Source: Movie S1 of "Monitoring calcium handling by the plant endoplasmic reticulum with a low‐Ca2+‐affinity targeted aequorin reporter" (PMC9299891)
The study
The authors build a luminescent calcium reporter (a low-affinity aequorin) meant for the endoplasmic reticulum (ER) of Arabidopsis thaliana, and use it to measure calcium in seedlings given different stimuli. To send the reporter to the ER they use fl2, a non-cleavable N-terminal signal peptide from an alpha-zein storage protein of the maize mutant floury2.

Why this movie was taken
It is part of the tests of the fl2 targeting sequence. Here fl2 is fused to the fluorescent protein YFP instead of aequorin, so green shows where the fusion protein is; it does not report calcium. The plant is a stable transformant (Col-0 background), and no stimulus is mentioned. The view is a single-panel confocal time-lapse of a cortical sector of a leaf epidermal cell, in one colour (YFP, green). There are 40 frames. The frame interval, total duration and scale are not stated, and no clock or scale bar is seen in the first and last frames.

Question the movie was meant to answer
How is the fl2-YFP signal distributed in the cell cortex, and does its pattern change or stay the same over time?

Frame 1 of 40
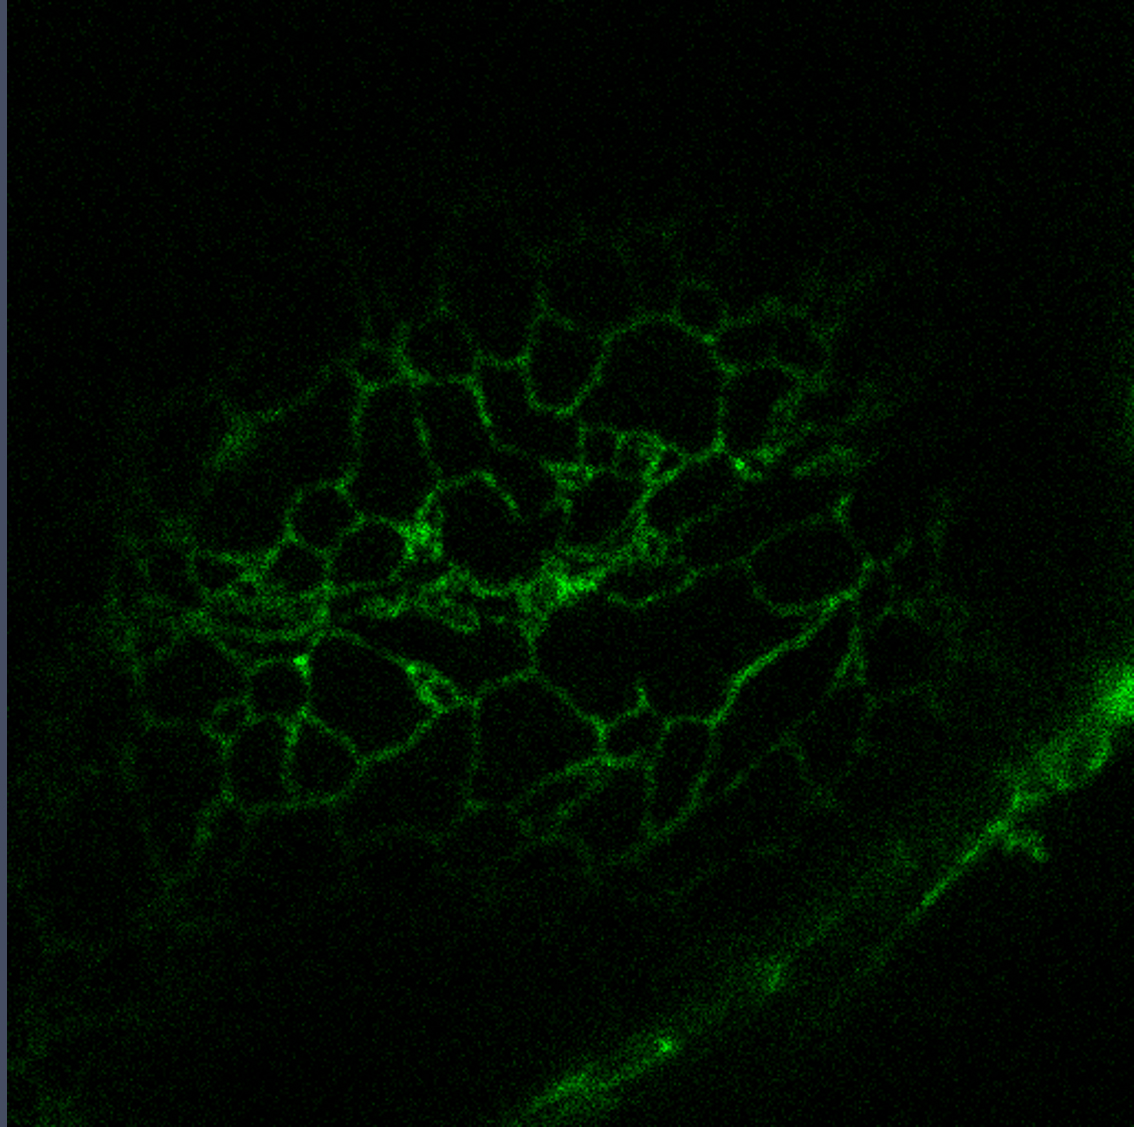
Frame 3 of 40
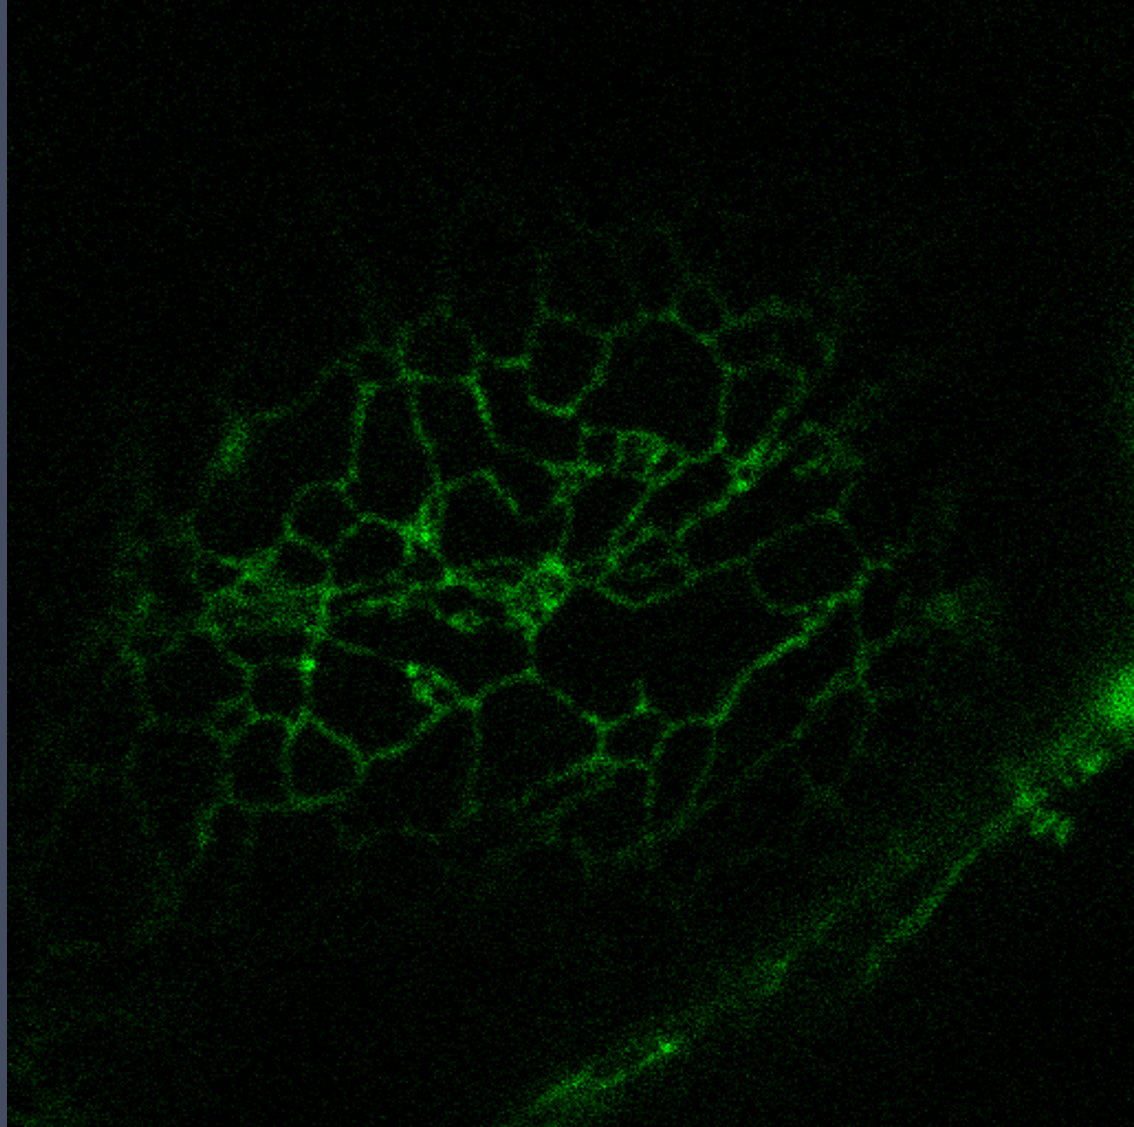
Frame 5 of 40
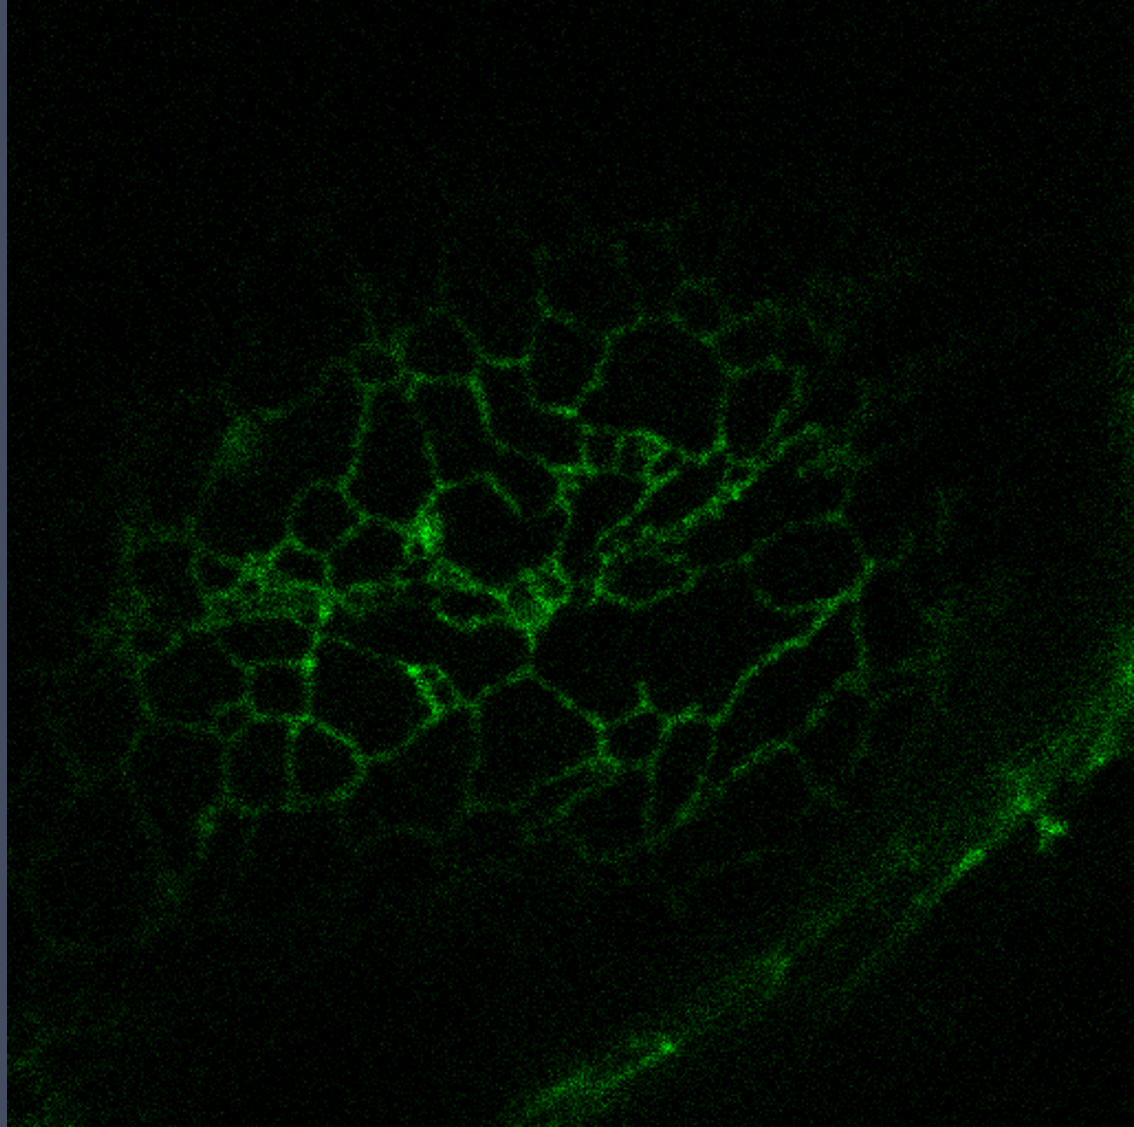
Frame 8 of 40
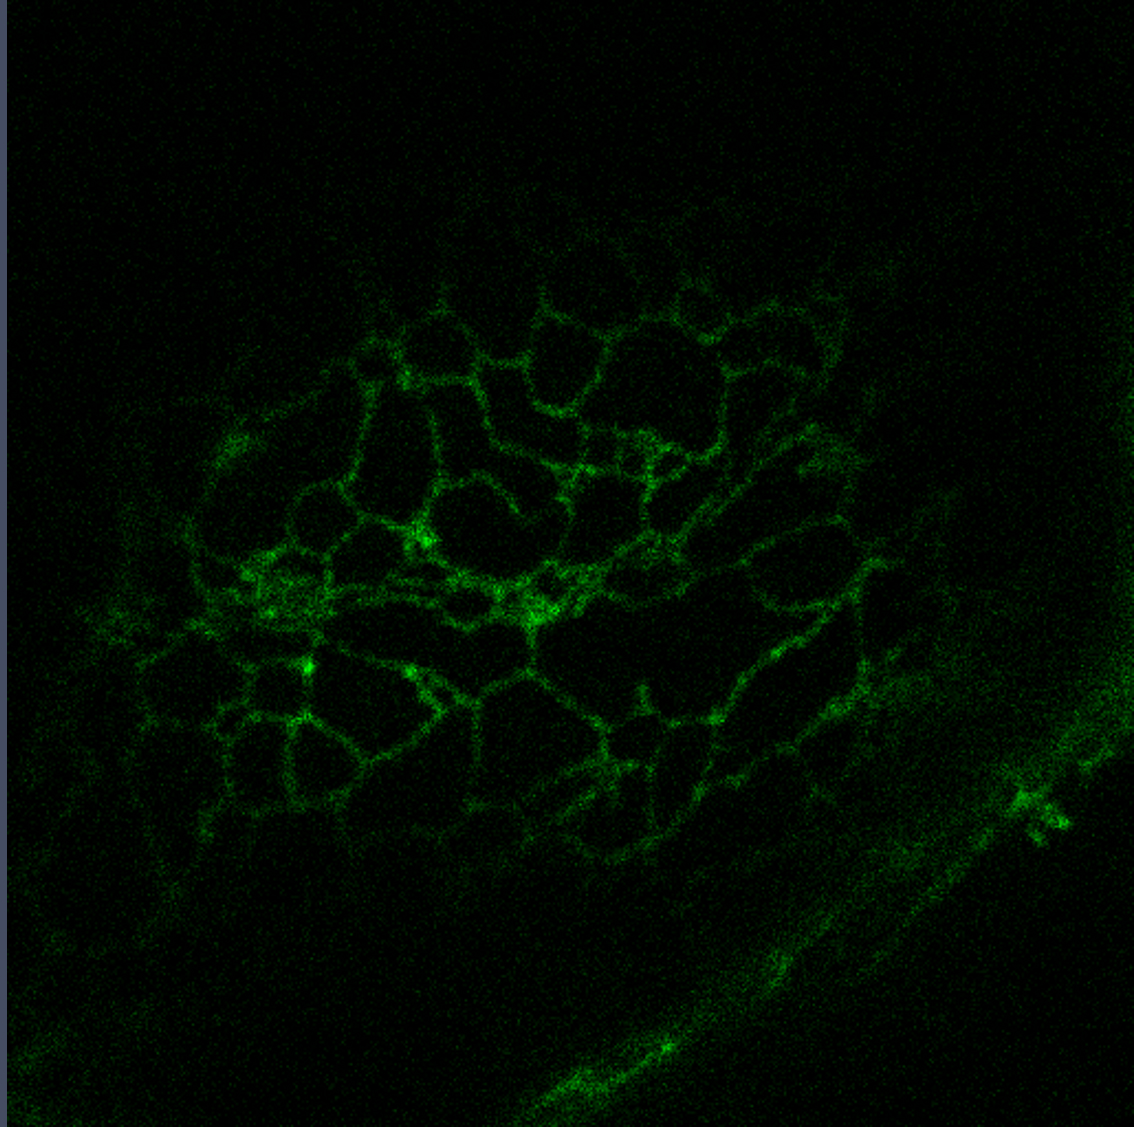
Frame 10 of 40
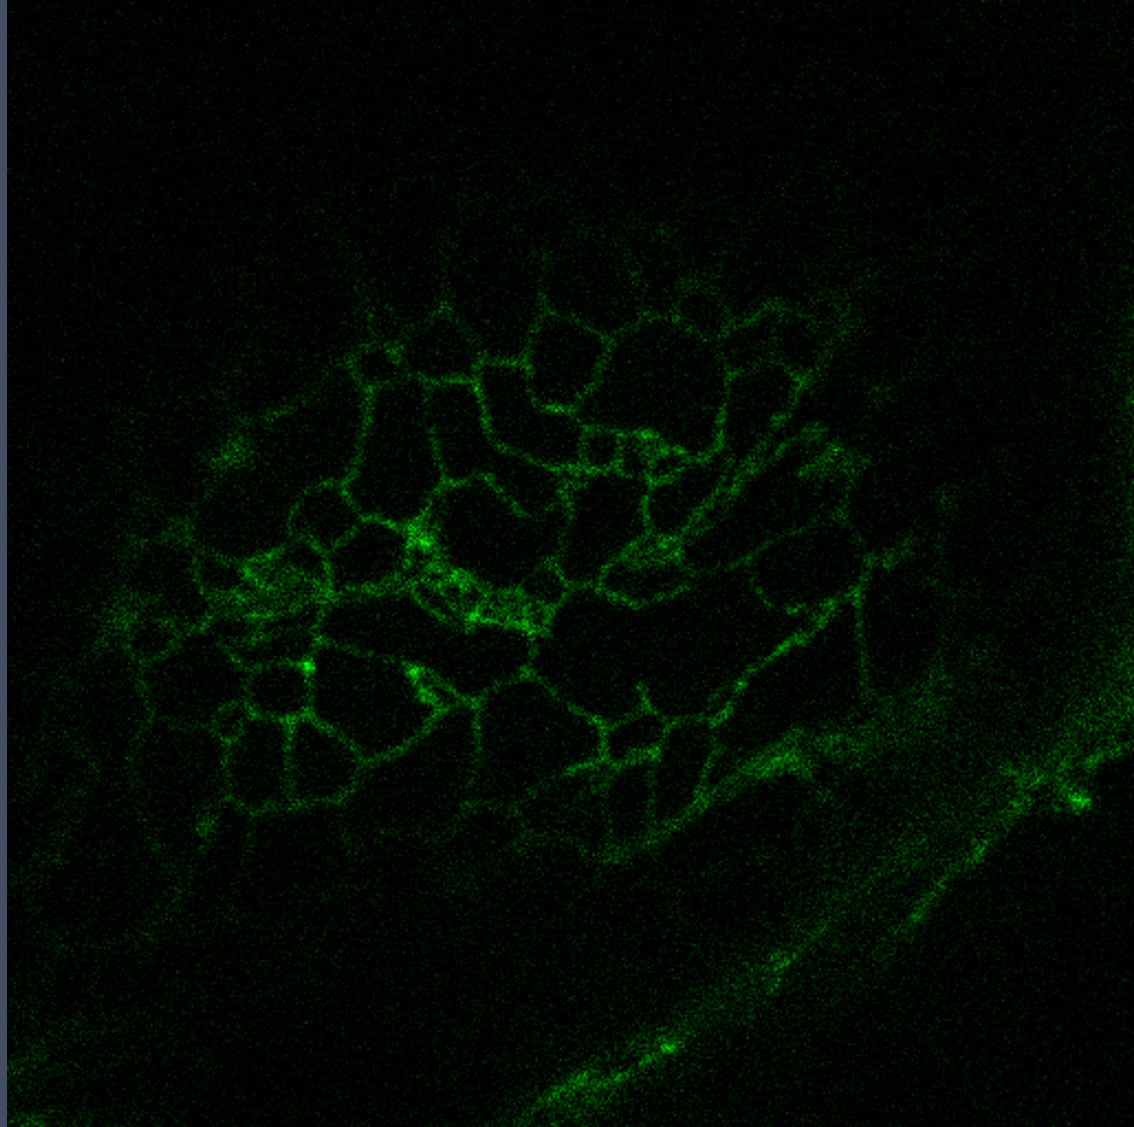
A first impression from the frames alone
A blind-ended ER tubule neither grows, retracts nor fuses while its neighbours are rebuilt. Seen: one short free-ended tubule persists through the whole movie with only slight tilting. Around it, a junction slides (about 13-15), a strand parts (18-19) and rejoins, and a sheet patch forms and drains (21-27). Established: free tubule tips in plant cortical ER usually extend, retract or fuse, and tubules can be held at ER-plasma membrane contact sites. Inference: the tip is probably anchored, or lacks fusion competence. Persistence through nearby disturbance is stronger evidence for anchoring than stillness alone.

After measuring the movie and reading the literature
A dead-end ER tubule persists, slowly shortening
In one leaf cell, one short dead-end tube of the endoplasmic reticulum lasts through all 40 frames without joining a neighbour, but it shortens by about a quarter because its tip creeps back towards a base that hardly moves.

The test the claim most needed came out against it. If the tip were anchored, it should stay put while its surroundings move. Instead the tip creeps about 9 px towards its base, the base junction has no net displacement, and the spur shortens from 32 to 24 px. None of the 26 junctions that could be followed (of 48) moved as far. The other deciding tests, a z-stack and a contact-site marker, cannot be run on this movie, and there is no second movie.

What does hold is simpler. In one cell, one short blind-ended tubule of the cortical ER is visible in 40 of 40 frames and is never seen to fuse. Near it a junction slides, a strand parts and rejoins, and a sheet fills and drains. The patch to its right loses its original pattern (correlation 0.33), while the spur keeps it (0.86). But the patches below (0.83) and left (0.90) keep theirs too, and 75% of the initial skeleton is in place throughout. Persistence is the rule here, so it is weak evidence for a tether at the tip.

My leading reading is a stub on a stable junction that retracts slowly (about 40%). It points into an empty polygon and no strand is seen touching it, so its failure to fuse says nothing about fusion competence. A tip held with some slippage (30%) is still possible, because it hardly wanders sideways. An end that leaves the focal plane, or shortening mimicked by defocus, is the third option (25%). These causes are inferred.

One event deserves a note. To the right, a junction near (790, 745) is covered by an ER stream at about frames 10-14. A tent-shaped bend is then seen there, and its arms come together at about 23-28, leaving a second blind spur that lasts to frame 40. This suggests that blind spurs can be left behind rather than grown. It is a single event. The place is the same only to within 10-15 px, and the end later shifts outward by about 10 px, so a fixed point is not shown.

The source paper says only that the movie shows typical, rapid ER remodelling; its fl2-YFP figures show other samples. The nearest paper, a 2016 review, already states that blunt ends are hypothesised to persist as plasma membrane contacts and lists persistent blind-end tubules after myosin interference. Fixed nodes in plant ER are established. This is one more instance of a known kind, with slow shortening and one bend closure as small additions.

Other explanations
1. Tip held at a stationary cortical point (the first reader's main idea). About 30%. For: small sideways motion; persistence through nearby rebuilding; the second site, where ER is found near the same place before and after a stream. Against: the tip moves more than its base and more than 26 of 26 tracked junctions; the second apex is fixed only to 10-15 px and its spur's end later shifts outward by about 10 px.
2. The tubule continues out of the focal plane, so the end is not real, or the apparent shortening is defocus. About 25%. For: single plane; the spur's plateau falls from 39-51 to 29 before partly recovering to 37; elsewhere a strand segment appears without visible attachment at 27-28. Against: the end stays compact and in place sideways.
3. Tip lacks fusion competence. Under 5%: never tested, since no strand was seen touching the tip.
4. Artefact (drift, repeated frames, noise). Under 2%.

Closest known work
PMC5216105 (Griffing et al. 2016 review; opened): nearest. Names blunt ends as a normal feature of plant ER, says blunt ends and three-way junctions are 'hypothesized to persist for long periods of time and therefore be sites of ER-PM MCSs', and lists 'more blind-end persistent tubules' with XI-K/XI-1 myosin tails. Same: persistent blind ends and the anchoring idea. What is left: one tracked spur in an Arabidopsis leaf cell with no stated treatment, its slow shortening, and one bend closing into a blind spur, which I did not find in the passages read.
PMC4033215 (opened): persistency maps of static tubules and punctae; tubules under 1 um excluded from counts.
PMC7094074 (opened): ER remodels around fixed nodes.
PMC5100027 (opened): SYT1 on stationary ER at plasma membrane contacts; a candidate tether, not blind tips.
PMC3866526 and PMC5853952 (opened by keyword): no matching case.
PMC4256883 (Hamada 2014, microtubules in ER elongation and anchoring): not available; it may hold closer images.

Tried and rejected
Anchored tip as the leading explanation: dropped to a rival because the tip moves 9 px while its base stays put. Single-frame tip and base tracking: too noisy; replaced by averages. Three-frame averages put the tip at y 687.5 around frame 2 against about 681 at frames 3-5, probably because the bright base is in the fit window; not used. Skeleton-endpoint census: 70-91 endpoints per block, mostly whiskers; no count claimed. Correlation of tip y with left-strand y (0.11): no coupling shown. Strand brightness beside the spur: too noisy. Site 2 top values at frames 1-9 touch or lie near the window edge; peaks used instead, so before and after positions rest on different landmarks. Lack of fusion competence: never tested.

